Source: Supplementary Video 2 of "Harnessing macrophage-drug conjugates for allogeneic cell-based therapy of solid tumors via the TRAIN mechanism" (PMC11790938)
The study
The authors load macrophages with human heavy chain ferritin (HFt), an iron-binding protein that forms a hollow 24-subunit cage and can carry drugs. They study how macrophages take up HFt, and what happens when loaded macrophages are cultured with cancer cells.

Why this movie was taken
It is one of three similar time-lapse confocal movies of live co-cultures. Mouse bone marrow-derived macrophages (BMDM) were loaded with HFt labelled with the green dye FITC, then put together with EMT6 mouse mammary cancer cells, shown in red (the paper names the red label as CellTrace for the companion movie). Green therefore reports labelled ferritin and red marks the cancer cells; overlap looks yellow. No drug treatment is mentioned. There is a single merged panel. The printed clock (HH:MM:SS.fff) runs from 0 to 4 min 59 s over 117 frames, about 2.6 s apart if evenly spaced. How long the cells had been together before the first frame is not stated. Scale bar 10 µm.

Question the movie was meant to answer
Where is the labelled ferritin in the two cell types, and does its distribution change over a few minutes of co-culture?

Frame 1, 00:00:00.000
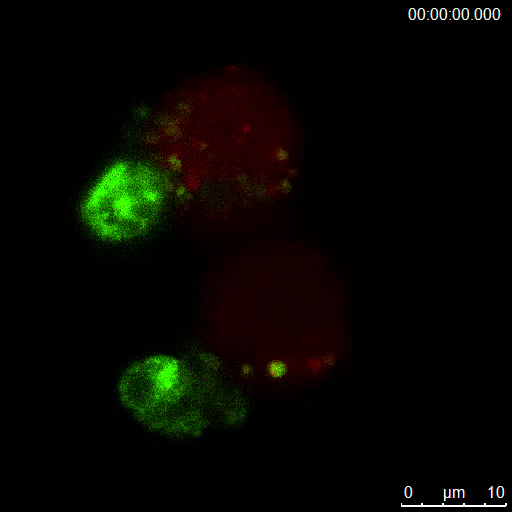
Two macrophages, each carrying a store of FITC-labelled heavy chain ferritin, sit against two larger, rounded EMT6 cancer cells. Macrophages generally take up ferritin by endocytosis. Human H-ferritin enters human cells through the transferrin receptor TfR1, but ferritin receptors differ between species [PMC5676598], so its route into these mouse cells is less certain. The cargo then moves through endosomes towards lysosomes, or can be released. The experiment asks whether loaded macrophages keep their ferritin or pass it to neighbouring tumour cells within minutes.

Most of the ferritin is still in the macrophages. The upper one holds it in bright patches on a diffuse background, with darker areas that may be vacuoles or other organelles. The lower one concentrates it in one compact mass, probably clustered endosomes or lysosomes, and has a dimmer lobe reaching towards its partner.

The cancer cells already contain discrete ferritin-positive spots that overlap their own label. In the upper cell many lie on the macrophage-facing side, but others lie at the far edge; the lower cell has one prominent body about 2 µm across. Between these spots most of both interiors shows the cells' own label and almost no ferritin signal, apart from faint haze in the upper cell. This fits transfer before filming began, with ferritin held in endocytic compartments. One frame cannot show the route (contact, vesicles or freed protein), nor exclude autofluorescence or spots lying on the surface. FITC also dims in acid, so lysosomal ferritin may be under-reported.

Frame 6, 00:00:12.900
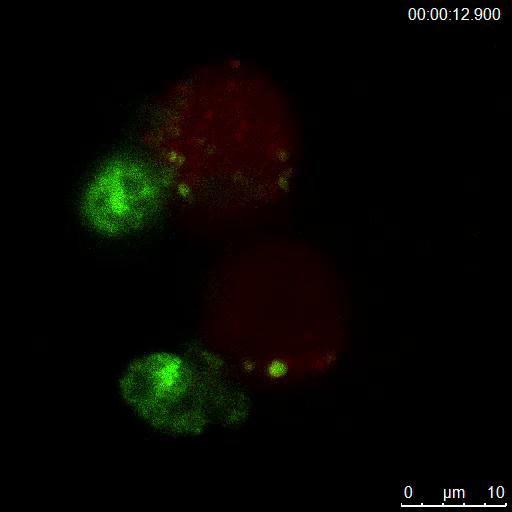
The upper macrophage is rearranging its ferritin store in the imaged plane, or the plane is now cutting through a different level of the cell. Its bright outer rim fades stepwise over 13 seconds, leaving a dimmer, more even signal around a central streak. The lower macrophage keeps its compact mass and dark area, so uniform bleaching is a poor explanation. Rolling or vertical movement of the upper cell is the likeliest, since its edge also softens; discharge of the rim's ferritin would be hard to tell apart from this.

In the cancer cells, the ferritin-positive spots persist and move by about a micrometre or less. One beside the upper macrophage becomes brighter and more compact, and its neighbour now appears as two. The small spot in the lower cell nears the large, almost stationary body, then draws back without merging. Such motion suits crowded endosomes, but no spot is seen crossing from macrophage to cancer cell.

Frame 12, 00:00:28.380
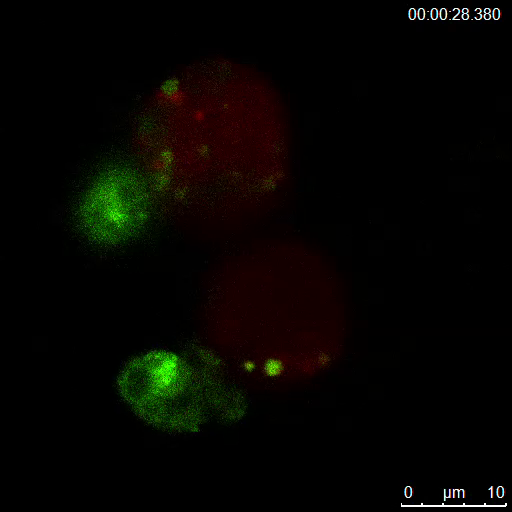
The upper cancer cell and its macrophage are probably turning or shifting through the imaged plane together, which brings different endosomes into view. Both cells move about 1 µm while the lower pair barely moves, so stage drift is a poor explanation. The macrophage's dark areas fill in and its edge blurs further, which supports the earlier reading of cell movement over discharge of ferritin.

In that cancer cell, a ferritin-rich body about 1.5 µm wide emerges at the edge from about 20 s and sharpens by 28 s, beside a patch rich in the cell's own label. It brightens nearly in place, several micrometres from the macrophage's main store, with no visible path from it. Meanwhile, far-edge spots and one near the macrophage fade. A compartment entering focus therefore explains it better than fresh transfer, though a vesicle arriving from above or below remains possible.

The lower cancer cell's small spot brightens and the large body edges slightly closer, but they stay separate.

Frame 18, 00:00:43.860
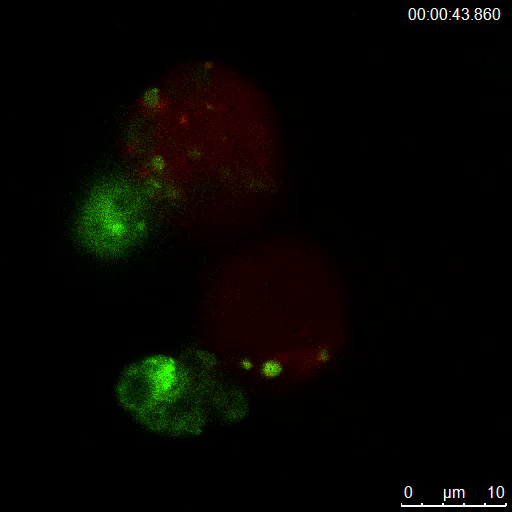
The upper cancer cell and its macrophage keep turning as a loosely coupled pair, carrying their ferritin stores with them. The cancer cell's top swings away by about 1.5 µm, its spots near the macrophage move less, and the macrophage slides about 1.1 µm along the contact. This pattern fits rotation plus drift better than independent transport of each endosome. The small spot at the cell's top, earlier rich mainly in the cell's own label, sharpens again from about 33 s with a clearer ferritin signal, as far-edge spots fade; the cell is probably also tilting through the plane.

The ferritin-rich body travels with its adjacent label-rich patch, so it is held inside the cell or firmly on its surface. One spot near the macrophage becomes rounder and brighter. In the macrophage, a dark area returns and a small ferritin spot sharpens on the cancer-facing side, but it moves with its own cell and does not cross.

The lower pair shifts much less. The cancer cell's two ferritin spots stay separate, and the macrophage keeps its compact store. Local motion, without visible transfer, explains most of this interval.

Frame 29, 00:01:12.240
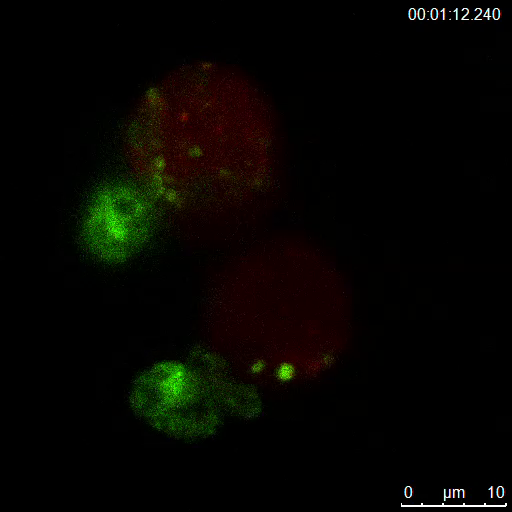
The lower macrophage and cancer cell are now the ones shifting, probably by rolling together. The macrophage and the cancer cell's large ferritin body both travel about 1.4 µm the same way, while the upper part of that cancer cell and its far-edge spot move much less. The small spot largely follows, dims, then returns elongated without merging, so passive carriage explains most of its motion. The macrophage's compact store dims as its dark area becomes less distinct, while the cancer cell's large body stays bright. This suits a changing section through the macrophage better than uniform bleaching.

The upper pair has nearly stopped sliding but still seems to tilt. Its cancer cell's peripheral ferritin body shrinks and fades together with the adjacent label-rich patch, supporting the earlier focus explanation. Spots at the macrophage contact and one deeper inside sharpen. In the macrophage, a vacuole-like dark area reappears and the small cancer-facing spot vanishes without being seen to cross.

Between its spots, the upper cancer cell's interior now carries a faint ferritin-channel haze, about twice as strong as at 0:44, while its own label is unchanged. Ferritin or freed dye may be spreading there, but autofluorescence or out-of-focus light is also possible.

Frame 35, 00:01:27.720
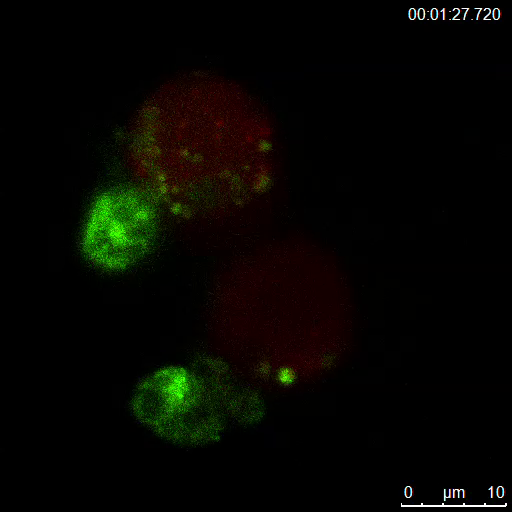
The upper pair is probably tilting back, bringing a ferritin-rich level of both cells into the imaged plane. The macrophage regains a sharp, bright rim with patchy stores inside, most clearly after about 1:22. This strengthens the earlier reading that its rim left the plane rather than discharging its ferritin, although it cannot exclude a small release.

The upper cancer cell's interior also becomes richer in ferritin label between the spots. Its diffuse signal nearly doubles in 15 s, most strongly towards the macrophage and along the lower edge, while its own label holds steady. A more heavily labelled level coming into view may explain part of this, but gradual spread of ferritin or freed dye is also possible.

Far-edge ferritin spots reappear within a few seconds and brighten, while the spot at the cell's top fades. They lie away from the macrophage with no visible path from it, so resident endosomes returning to view explain them better than new delivery. The contact spots shift about 1.3 µm. Faint ferritin signal extends from the macrophage along the cancer cell's flank, possibly a thin protrusion or blur from another level.

In the lower cancer cell, the small spot fades gradually as it nears the large body, which stays compact. No merger is seen, so it is probably leaving focus.

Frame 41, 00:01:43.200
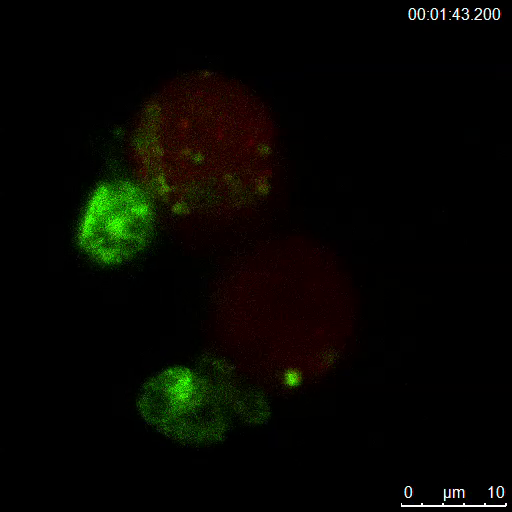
The upper macrophage now holds its ferritin in a stable arrangement while the whole cell slides about 0.7 µm. Its bright rim, central mass and patch near the contact travel together without obvious dimming, so there is no sign of large-scale discharge or bleaching. The largest contact spot in the adjoining cancer cell moves about 0.4 µm away from the macrophage. It therefore probably belongs to the cancer cell, although attachment to its surface is possible.

That cancer cell is probably still tilting. Its far-edge spots dim and shift slightly, one inner spot sharpens as its neighbour fades, and the spot at its top reappears near 1:40. A small ferritin spot in the faint signal along its flank persists, which fits a macrophage protrusion or vesicle better than blur alone.

In the lower cancer cell, the small spot disappears by about 1:35 while the large body neither grows nor clearly brightens, favouring loss from focus over fusion. That body and the lower macrophage shift about 0.5 µm together; no transfer is visible.

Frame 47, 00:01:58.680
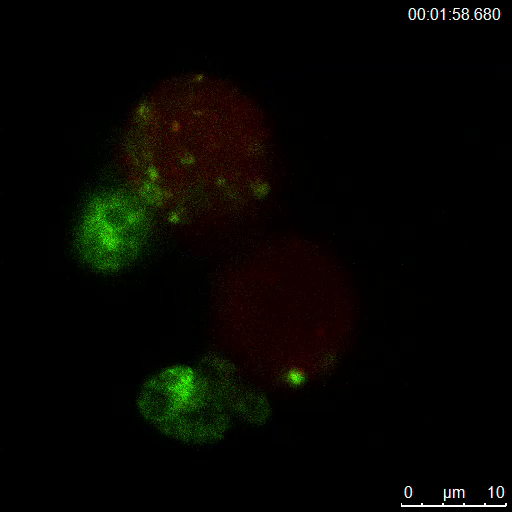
The upper macrophage and cancer cell start moving together again, and the macrophage probably tilts back out of the imaged plane. From about 1:48 its bright ferritin rim fades and its edge softens, while a vacuole-like dark area opens beside a streak of persisting signal. This repeats the opening seconds, and since the rim returned after that loss, reversible tilt explains it better than discharge. The neighbouring lower macrophage keeps its compact store.

Most ferritin spots in the upper cancer cell shift about 0.8-1 µm, roughly with the macrophage, so the cell carries them passively. At the contact, an elongated cluster resolves into two brighter spots, probably endosomes already there coming into focus. One inner spot that at about 1:00 held mostly the cell's own label now carries clear ferritin signal too. Focus should change both labels together, so this compartment may really be gaining ferritin label or losing acidity. The diffuse ferritin signal around it is also slightly higher.

The small spot on the cancer cell's flank vanishes by about 1:51 as the rim fades, so a macrophage structure leaving focus fits, but its identity remains open. The lower cancer cell's large body shifts only about 0.4 µm. No spot is seen crossing.

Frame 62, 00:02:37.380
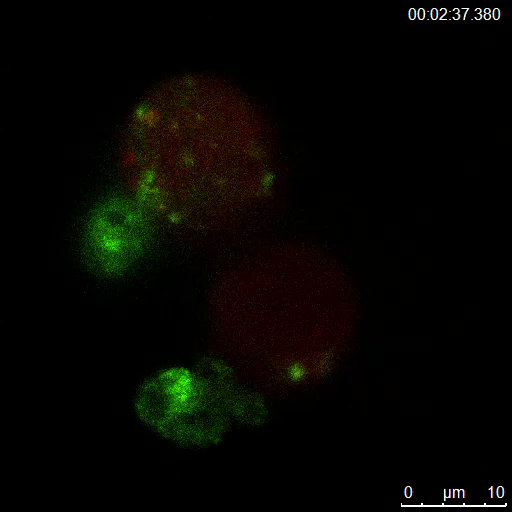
Ferritin label is becoming more widespread inside the upper cancer cell. Its diffuse signal grows by about half over 39 s while the cell's own label stays constant and the macrophage dims. Loss of the cancer-cell label cannot therefore explain the changing balance. Spread of ferritin or freed dye is plausible, whether newly arrived or leaking from endosomes the cell already held; rising autofluorescence remains possible.

The cell is probably also turning in the plane. Ferritin spots at its top and far edge shift about 1 µm in the same rotational direction, while a central spot and the lowest contact spot hardly move. The macrophage slides about 1 µm the same way by 2:22, then slips most of the way back, so the contact is loose. Independent endosome transport would not readily give this shared pattern. A label-rich patch sharpens beside an upper-edge ferritin spot, perhaps the pairing seen earlier, returning to focus.

The macrophage's outline shrinks while its central ferritin mass and vacuole-like dark area persist, continuing the probable tilt.

The lower cancer cell's large body moves about 0.5 µm and becomes dimmer late on. With the neighbouring macrophage's store still bright, focus loss is likelier than uniform bleaching; acidification could also dim FITC. No spot is seen crossing.

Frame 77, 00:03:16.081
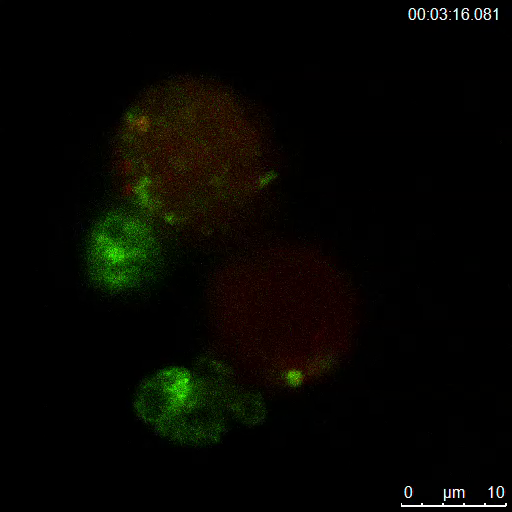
The upper cancer cell keeps filling with diffuse ferritin signal, which rises by about a third while its own label is unchanged. By the end of the interval the signal covers nearly the whole section, including parts far from the macrophage. Scattered macrophage light would not easily reach there, so spread of ferritin or freed dye is likelier, with rising autofluorescence as the main alternative.

The cell is probably also tilting through the imaged plane and back while turning with its macrophage. Between about 2:45 and 2:55, ferritin spots sharpen almost together at its top, in its interior and near the far edge; most interior ones fade by about 3:10. Such synchronous change fits a passing layer of resident endosomes better than simultaneous delivery or degradation. Ferritin spots persist at the contact. At the far edge, ferritin dims and reappears as an elongated body, perhaps a tubular endosome or adjoining vesicles. The macrophage slides about 1.2 µm around the contact, mostly after 2:55, carrying its central store and dark area with it.

In the lower cancer cell, the large ferritin body regains brightness by 2:45, which strengthens the focus explanation over lasting acidification. A faint diffuse ferritin signal is now detectable in this cell too, much weaker than in its neighbour. No spot is seen crossing.

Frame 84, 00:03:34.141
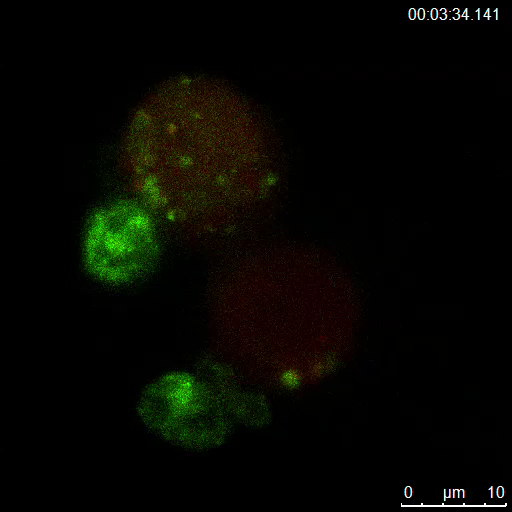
The upper macrophage and cancer cell are probably tilting back through the imaged plane, revealing ferritin stores they already held. The macrophage regains a bright rim and patches around its vacuole-like dark area from about 3:26, the second such return after fading, which again favours reversible movement over complete discharge. This return reaches only about two-thirds of the opening brightness, less than the first one did, so bleaching, partial release or a different section has probably also dimmed it. It slides about 1 µm around the contact, mostly after 3:29.

Over the same seconds, the cancer cell's ferritin spots sharpen at its top and across its interior, while the label-rich patch at its upper edge fades and the elongated far-edge body becomes compact, perhaps seen end-on. Endosomes scattered this widely would hardly be filled at once, so a layer coming into view is likelier than delivery. The diffuse ferritin signal between them is different: it continues its slow rise, by about a quarter in 18 s, with only a slight change in the cell's own label.

The lower pair drifts about 0.5 µm, and both its compact ferritin stores soften slightly. A small focus drift could therefore contribute, sharpening one pair while blurring the other. No ferritin spot is seen crossing.

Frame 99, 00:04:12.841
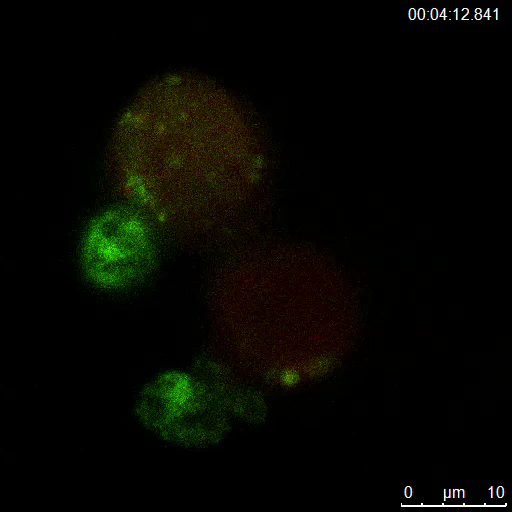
The upper cancer cell and its macrophage rock together, turning one way and then back. Until about 3:52, ferritin spots at the cancer cell's top swing about 1 µm while far-edge spots sink and the macrophage rises along the contact. By 4:08 all these movements have reversed, the top swinging back about 2 µm. The lowest contact spot moves much less, so this is probably a loosely tethered cell pivoting near the contact.

Despite the reversal, the cell's diffuse ferritin signal keeps climbing and is now strong throughout the section, against a steady background of its own label. A change of section alone should have reversed too. The inner spot that began label-rich now has similar ferritin and label signals, suggesting that compartments as well as the space between them have gained ferritin label. The macrophage's rim softens while its central store and dark area persist. The elongated far-edge body resolves into two, suggesting adjoining vesicles over a single tubule, although fission is possible.

The lower cancer cell's large ferritin body stays nearly still but dims, as a faint patch appears beside it on the macrophage side and its far-edge spots form a ferritin-positive band. Its diffuse signal also rises, more on the macrophage side. Its macrophage dims slightly, so focus drift or mild bleaching may contribute. No spot is seen crossing.

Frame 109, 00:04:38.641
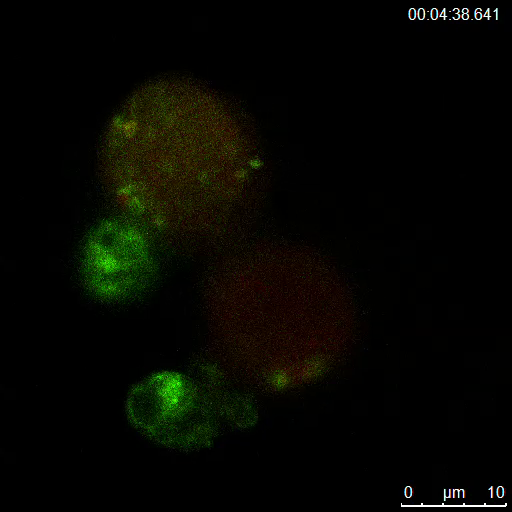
The lower macrophage is probably rolling so that a different section of its ferritin store enters the imaged plane. From about 4:25 its compact mass brightens, a ferritin-positive rim sharpens and a dark, vacuole-like area about 2.5 µm wide opens beside it. The recovery is only partial, so a changed section explains the gain while some bleaching or loss may remain. The large ferritin body in its cancer cell shifts about 1 µm the same way and blurs. On the side away from the macrophage, the far-edge spots persist as an elongated ferritin-positive band next to a spot rich in the cell's own label. No ferritin is seen passing between the cells.

The upper cancer cell drifts and turns, carrying its upper-edge and contact spots about 1-1.3 µm. Its macrophage slides about 1 µm, fastest in the last 5 seconds, as its rim and store soften. The spots at the cancer cell's top and interior fade while one far-edge spot becomes compact and bright, which fits continued tilting of resident endosomes. The diffuse ferritin signal rises only a little further and is now spread fairly evenly, so its growth is probably slowing.

Most cells share some sideways motion, so slight stage or fluid drift may contribute, and a small focus change could sharpen one macrophage while blurring the other.

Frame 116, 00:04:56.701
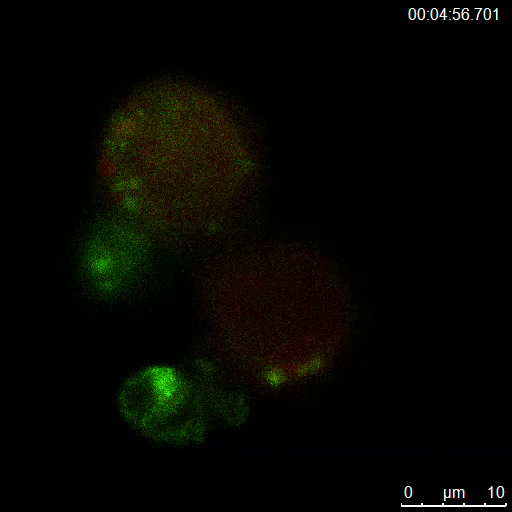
The upper macrophage is probably tipping out of the imaged plane again: between about 4:41 and 4:52 its ferritin rim and patches blur, and its dark area fills in around one persisting central store. Its cancer cell changes section too. The far-edge ferritin spot fades and the lowest contact spot disappears, while a patch rich in the cell's own label appears at its edge by about 4:51. The diffuse ferritin signal dips slightly, and so does the cell's own label, as a changing section would give. The main contact spots shift less than 1 µm and stay with the cancer cell.

The lower pair does the reverse. The cancer cell's large body becomes brighter and more compact, and its far-edge band sharpens into an elongated ferritin-rich form. Focus therefore explains part of the earlier dimming, but the large body stays well below its opening brightness, so bleaching, acidification or loss is still possible. The macrophage moves about 1 µm, keeping its store and vacuole-like area.

Across nearly five minutes no spot is seen crossing, but the upper cancer cell has filled with diffuse ferritin-channel signal and the lower one has gained a little. Some spots probably arrived before filming, whereas the diffuse rise happened here; it may be continuing transfer, escape from endosomes or rising autofluorescence.

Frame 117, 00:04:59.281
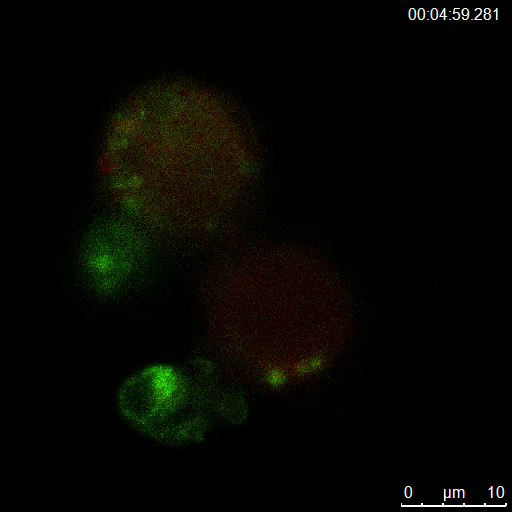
Neither cell type visibly redistributes its ferritin in these last 2.6 seconds. The lower macrophage keeps its bright, compact store beside the vacuole-like dark area, and the upper one stays blurred around its central store. In the lower cancer cell, the large body, now the compact spot on the macrophage side, and the elongated far-edge band shift only slightly. The upper cancer cell likewise keeps its contact spots, its diffuse ferritin signal and the label-rich patch at its edge. These small changes are no larger than the usual variation between frames.

That stillness fits ferritin spots held in compartments that mostly move with their cells, probably endosomes or lysosomes, over a diffuse signal that changes slowly. The densest single store in view is still a macrophage's, and both cancer cells still hold discrete spots, as at the start. What differs is the interior of the cancer cells, which began with almost no diffuse ferritin signal and ends with a strong one in the upper cell and a weak one in the lower. Transfer could explain this, but without cancer cells kept apart from loaded macrophages, autofluorescence cannot be excluded, and fluorescence alone cannot show whether the dye is still attached to intact ferritin.

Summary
Macrophages usually hold endocytosed H-ferritin in endosomes and lysosomes, and could pass it on by release, vesicles or contact. Here, two loaded macrophages stay beside two EMT6 cells for five minutes, and the cancer cells contain discrete ferritin-positive spots from 0:00. The main change is inside the cancer cells. The upper one begins with almost no diffuse ferritin signal; this becomes visible by about 1:12, spreads through the cell by 3:16 and is strongest near 4:39. The lower one gains about a fifth as much. Both cells' own label stays nearly constant, so the ferritin-channel signal itself rises.

The upper pair also turns and tilts: the macrophage's rim fades by 0:13, returns after 1:22, fades from 1:48, returns from 3:26 and blurs by 4:52. Reversible tilt explains most of this, but the returns reach only about 87% and 66% of the opening signal. The lower macrophage keeps a compact store that dims and partly recovers. In its cancer cell the large body persists as the compact spot seen at 4:59, while the far-edge spots become an elongated ferritin-rich band.

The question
Ferritin label lies mainly in the macrophages, as patches and compact masses over diffuse signal, and as spots in both cancer cells, many near the macrophage contact in the upper one (0:00, 1:12, 1:58). The distribution does change: diffuse signal builds up in the cancer cells, first mainly on the macrophage side of the upper one (1:27), then throughout it (4:12). Spots come and go mostly with cell motion and focus, and none is seen crossing.

The build-up fits transfer, as the authors describe it. It could also be ferritin or freed dye leaking from endosomes already in the cancer cells, FITC brightening as it leaves acidic compartments, or autofluorescence, which can itself rise during illumination [PMC12407279]. A companion movie shows a similar rise, but none of the three supplied movies has unloaded macrophages as a control.

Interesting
1. The upper cancer cell fills with diffuse ferritin signal over minutes, far more than the lower one. Ferritin may be reaching the cytosol. I am confident of the rise, unsure of its cause. Image cancer cells with unloaded macrophages, vary the light dose, and use a pH-insensitive dye on ferritin.

2. A compartment in the upper cancer cell first rich in its own label has about equal ferritin signal by 4 min, and the lower cell's far-edge band becomes richer in ferritin too. Endosomes might be gaining ferritin, or losing acidity. My confidence is moderate for the first, low for the second. Track them in fast 3D with Rab5 and LAMP1 markers.

3. The upper macrophage keeps its contact while moving a net 25-30° around the cancer cell, and several ferritin spots stay near that contact. A loose adhesion could favour local transfer. The motion is clear, a role in transfer speculative. Block adhesion or separate the cells with a porous insert, and test which receptor these mouse cells use, since ferritin receptors differ between species [PMC5676598].

